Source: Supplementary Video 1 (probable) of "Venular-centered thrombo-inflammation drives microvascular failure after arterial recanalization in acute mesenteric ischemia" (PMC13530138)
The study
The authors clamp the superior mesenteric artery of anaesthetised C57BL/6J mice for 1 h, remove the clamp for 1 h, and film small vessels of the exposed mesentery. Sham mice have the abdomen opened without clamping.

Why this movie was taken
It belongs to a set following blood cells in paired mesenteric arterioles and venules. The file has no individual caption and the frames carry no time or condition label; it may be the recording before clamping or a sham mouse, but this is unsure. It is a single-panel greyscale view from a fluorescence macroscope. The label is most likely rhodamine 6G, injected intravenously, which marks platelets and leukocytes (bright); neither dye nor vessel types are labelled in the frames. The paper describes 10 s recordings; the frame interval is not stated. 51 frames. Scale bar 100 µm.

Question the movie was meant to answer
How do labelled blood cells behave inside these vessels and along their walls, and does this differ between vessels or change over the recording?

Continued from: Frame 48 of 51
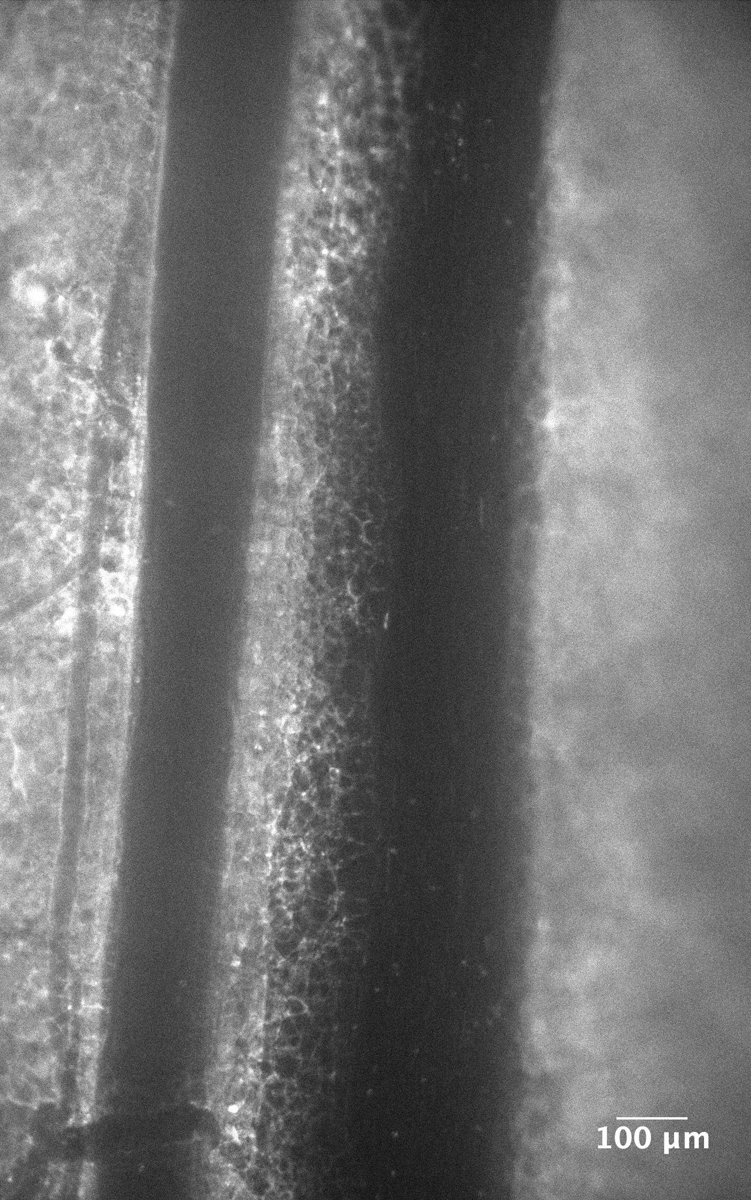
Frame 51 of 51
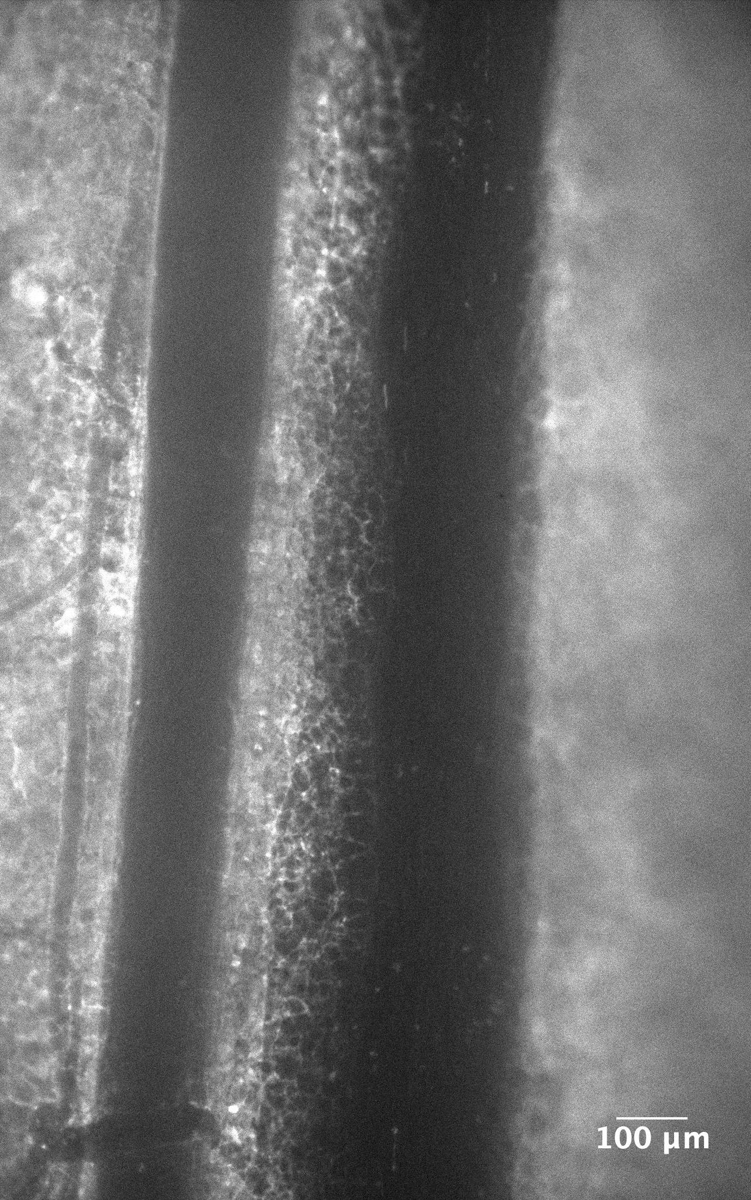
The presumed venule ends the recording still well perfused, with labelled cells changing speed as they travel but none captured for good. The adipocyte-side edge cell covers roughly 120, 90 and 105 µm in its last three steps, so its earlier slowing did not lead to arrest. Nearer the opposite wall, a free cell moves about 180, 165 and then 120 µm per frame, its streak shortening as it nears the fixed downstream cluster. Because the edge cell speeds up slightly over that last step, drift into slower plasma fits better than a fall in whole-vessel flow; a brief selectin tether remains possible.

Rolling continues: a compact cell near the opposite wall goes on at about 16 µm per frame, and one cell upstream has rolled through all 51 frames, about 290 µm. In the narrower vessel, the cell against the outer wall creeps on at about 10 µm per frame, opposite to venular flow.

The fixed cells do not multiply, and neither vessel changes calibre or forms a thrombus. Overall, the venule carries abundant, sustained rolling with little firm adhesion, while slow wall contact in the narrower vessel is rare and brief. About 10 s without a labelled comparison cannot establish the condition.

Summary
Two parallel mesenteric trunks stay open throughout, with fat between them: a narrower presumed arteriole and a wider presumed venule. Times assume 51 frames span 10 s (0.2 s per frame).

In the venule, blood carries some labelled cells freely at roughly 0.35–1.2 mm/s. Many others creep the same way: 57 slow tracks of seven or more detections have a median speed near 38 µm/s (middle half about 26–53), with about twenty in view at once and one lasting the whole recording. They are most likely leukocytes rolling on endothelium. Their steps vary independently, as expected from bonds forming and breaking. One held upstream cell lets go after frame 13 (2.4 s) and speeds up; a dot in the downstream cluster also creeps away. A bright body, probably a leukocyte pair or small clump, travels about 1.5 mm along the far wall over frames 24–39 (4.6–7.6 s) without stopping. A midstream cell slows from about 245 to 35 µm per frame over frames 31–41 (6–8 s), reaches the fixed cluster by frame 44, but does not stay.

In the narrower vessel, most cells are faint streaks of several hundred µm. At least four slow bodies appear near its walls (from frames 11, 14, 22 and 47), moving about 10–15 µm per frame in the opposite direction to the venular cells.

Neither trunk visibly changes calibre or forms a thrombus.

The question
The movie largely answers it for these vessels. The presumed venule has abundant sustained rolling, free-flowing cells, and a dozen or so fixed cells at both its ends (compare frames 1, 27 and 51). The narrower vessel has fast flow with rare, brief slow wall contacts. Individual cells change speed or let go, but the overall pattern shows no clear trend. Rolling with little adhesion does not identify the condition: surgical exposure alone induces P-selectin-dependent rolling in mouse cremaster [PMC4396399], and unstimulated mesenteric veins of about 200 µm, labelled with rhodamine 6G, showed rolling near 60 µm/s in vehicle-treated mice [PMC3919751]. Another recording of the set with similarly clean vessels shows only a handful of slow tracks in its wider vessel, but its condition is also unlabelled. Firm adhesion, the dye, vessel identities and true speeds remain unconfirmed.

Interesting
First, slow bodies in the narrower vessel appear abruptly and move against the venular direction. Opposed flow supports an arteriole–venule pair, and sudden appearance suggests brief tethering out of fast blood, unusual for an arteriole; cells in fine vessels over the wall are an alternative. Confidence is moderate for the direction, low for arteriolar tethering; depth sections, faster imaging and P-selectin blockade would test it.

Second, slow cells are common at the upstream and downstream ends of the venule but sparse between: eleven tracks cross a line near the upstream end and one crosses mid-segment. Patchy adhesiveness, uneven shear or uneven focus could each cause this. Confidence in the cause is low; imaging at several depths with flow measurements would separate them.

Third, the fixed cells move with the tissue, so they are not debris on the optics, but they could be adherent cells or perivascular macrophages or mast cells. Sections stained for CD45, CD41 and macrophage markers, and recordings beyond 30 s, would decide.

